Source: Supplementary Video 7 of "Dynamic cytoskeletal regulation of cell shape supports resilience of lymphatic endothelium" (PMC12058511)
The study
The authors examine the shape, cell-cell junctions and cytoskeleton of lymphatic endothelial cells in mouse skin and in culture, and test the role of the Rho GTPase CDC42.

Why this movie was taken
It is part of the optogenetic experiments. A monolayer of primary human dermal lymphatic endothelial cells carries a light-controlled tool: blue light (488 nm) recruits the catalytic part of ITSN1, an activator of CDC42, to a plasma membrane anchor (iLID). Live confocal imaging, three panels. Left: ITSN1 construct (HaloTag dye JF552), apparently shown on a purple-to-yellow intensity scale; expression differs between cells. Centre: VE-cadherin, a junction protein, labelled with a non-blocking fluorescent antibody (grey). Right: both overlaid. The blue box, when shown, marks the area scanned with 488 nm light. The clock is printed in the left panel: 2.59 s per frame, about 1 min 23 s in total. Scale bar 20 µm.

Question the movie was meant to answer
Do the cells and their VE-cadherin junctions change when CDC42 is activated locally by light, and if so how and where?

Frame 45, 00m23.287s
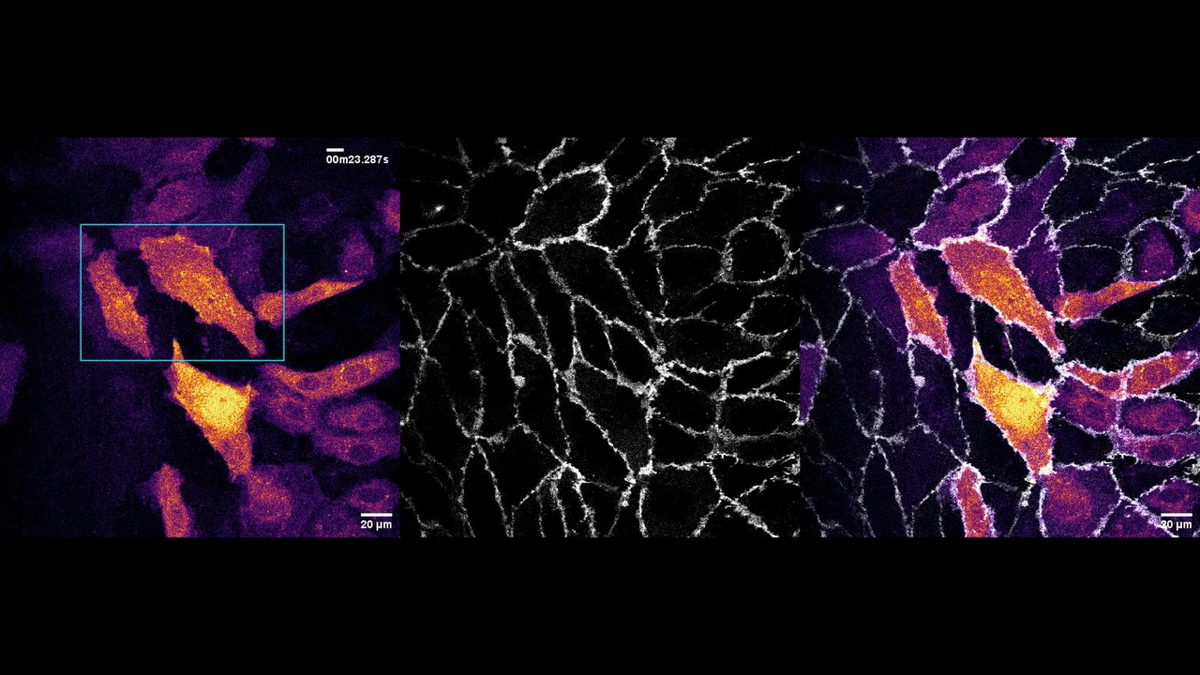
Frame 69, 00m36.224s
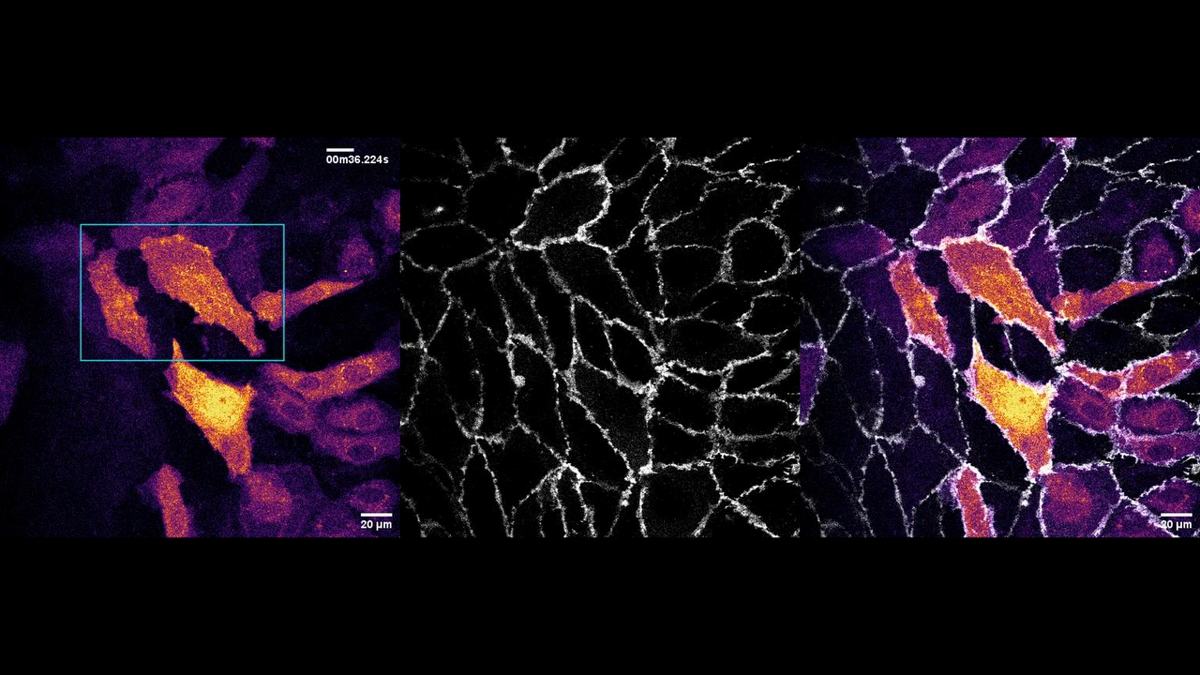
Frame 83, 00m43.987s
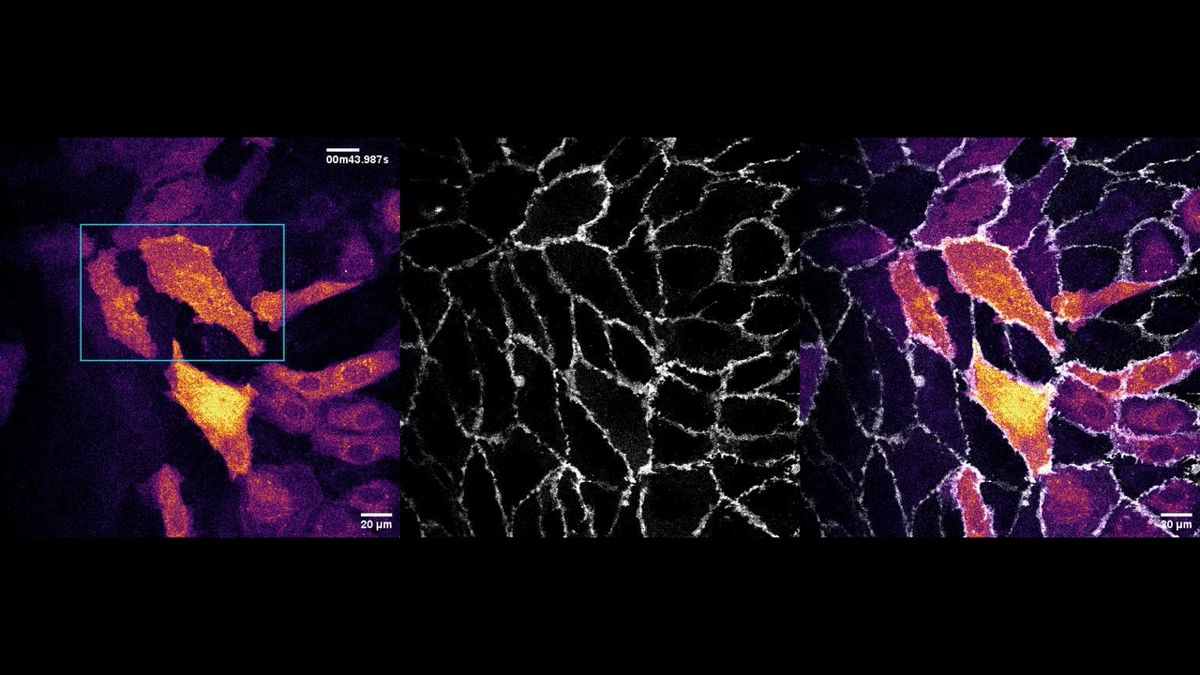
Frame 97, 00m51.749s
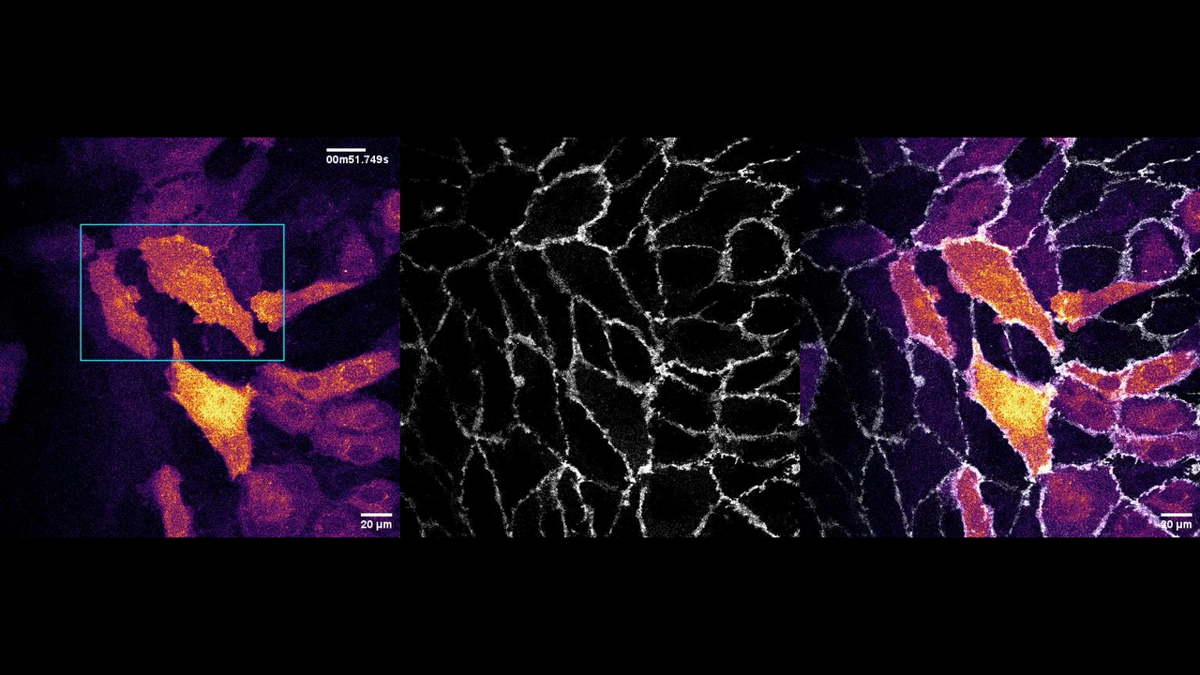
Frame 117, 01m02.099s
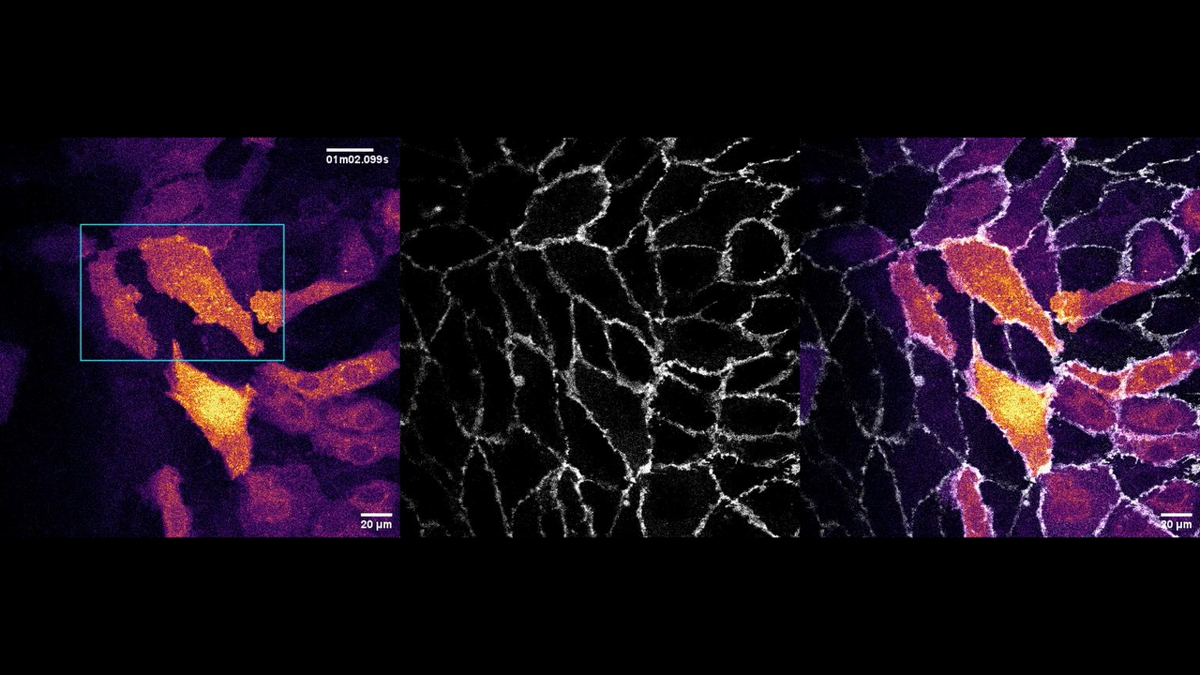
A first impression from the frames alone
About a minute of light turns smoother edges into separate rounded lobes with clefts. Seen: the elongated cell's blunt end becomes a multi-lobed fan, and the narrower cell gains a blunt lobe with a notch below it. Known: lymphatic endothelial cells of initial lymphatics in tissue have a lobed, oak-leaf outline with overlapping flaps. Inference: local CDC42 activation may be enough to start a lobe-and-cleft outline resembling that shape, without first rearranging junctions. The resemblance is only in outline; stability and junction pattern are untested.

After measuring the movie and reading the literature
Light-switched CDC42 pushes out flaps at lit edges
Under about a minute of blue light that recruits a CDC42 activator, all three strongly labelled lit cells in one movie spread, and one clearly went from a smooth to a notched outline, but the authors already show these flaps, and their likeness to the leaf-shaped cells of real lymphatic capillaries was not tested.

What could not be tested comes first. This movie has no inactive activator, no Rac comparison, no CDC42 loss and no follow-up beyond 83 s, so it cannot say whether the lit outlines are a first step to the leaf shape of lymphatic capillary cells. No other movie gives an independent repeat: Video 8 is the same cell enlarged.

What is seen is spreading. Three of three strongly labelled lit cells gained area: +31% and +39% for the narrow and elongated cells, +13% for the big one, at one fixed level. The best control is inside the elongated cell: its lit part grew from 126 to 371 µm2 while its unlit part shrank from 463 to 413. The edge advanced progressively by up to about 10 µm, with little loss by 80 s.

The claim of smooth edges becoming lobes with clefts is narrower. The narrow cell passes clearly, from 0-1 to 6-8 notches at three relative levels. The elongated cell visibly forms a lobed fan, but its lit part gains only 1-2 notches, no more than its unlit part. The big cell was already notched and shows no consistent rise. So the count is one of three. Thresholds matter: an unlit cell gained 14% at one level, others 5-12% at relative levels, and one rose from 3 to 7 notches.

Some of the change is unmasking. Faint construct already lay in many of the later lobe areas before light, and membrane recruitment brightens such thin flaps. At a sensitive level, the lower flaps still rose from 14 to 86 µm2, so growth is real too.

Along one border, the VE-cadherin line moved at most 2 px while the construct edge moved 9-14 px. In the fan as a whole, junction signal changed somewhat more. Extension past a largely unmoved junction line is shown there, not complete junction stability.

The source paper reports this: junction-based-lamellipodia-like protrusions beyond VE-cadherin, only in the lit area, with scalloped outlines in Fig. 5k, apparently of these cells, and a model in which CDC42 extends overlaps of lobed cells. The same tool in blood endothelium gave local extension and overlap, rounder cells under global light, and similar effects from a Rac activator.

Best explanation: uneven lamellipodia plus unmasked flaps, about 85% likely. The leaf-shape reading is possible, about 8-10%, and untested. What remains new is a notch count that is clear in one cell, so interest is low.

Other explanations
1. Unmasking of existing flaps alone: dim shelves before light support it; the moving tip at a sensitive level and the late second lobe speak against it as sole cause. It contributes; sole cause about 0.08.
2. Generic spreading, not specific to CDC42: the Rac activator OptoTIAM also extends cells into the lit area and raises overlap in blood endothelium. Not excluded; compatible with the best explanation. About 0.6 that a Rac activator would give a similar outline (inference).
3. Blue-light effect or blebbing: no such control in this movie; authors report no response with iLID alone. About 0.04.
4. Drift, focus or threshold: drift is under half a pixel, but thresholds change areas of unlit cells by up to 14%, so small changes such as the big cell's +13% at level 75 are weak. As explanation for the elongated and narrow cells, about 0.03.
5. Onset of the tissue leaf shape: about 0.1. Not tested by this movie.

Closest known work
Nearest: PMC12058511 (source, opened): same flaps and very likely the same cells; area measured, notches not counted. PMC10393062 (opened in passages): same ITSN1 tool in blood-derived endothelium, with local extension into the lit area, overlap, ruffling, no filopodia and no striking VE-cadherin change. It differs in that cells became rounder by form factor under 10 min global light, and the Rac tool acts alike. PMC6119192 (abstract only): junction-based lamellipodia with VE-cadherin inside and a new junction at the front. PMC4320108 (abstract only): spontaneous local lamellipodia in confluent endothelium. Left as new: only a cleft count, clear in one cell.

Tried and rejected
My first draft said unlit cells changed by 2% or less; this was wrong, because it left out the right unlit cell (+14% at level 90) and is corrected. It also treated the elongated cell's 0 to 3 clefts as lobing, but the within-cell control does not support that count. Levels at which cells merge with neighbours were dropped. Lobe-B low-level tips and the notch profile were contaminated or too local to use as numbers. Absence of VE-cadherin on the new lobes is not proof against tissue likeness: about 20% of tissue lobes have button junctions at the neck with none at the border. Not run because the data do not exist here: inactive GEF, blue light only, CDC42 depletion, Rac activator, hours of light. Lobe spacing against tissue was not measured: too few lobes.

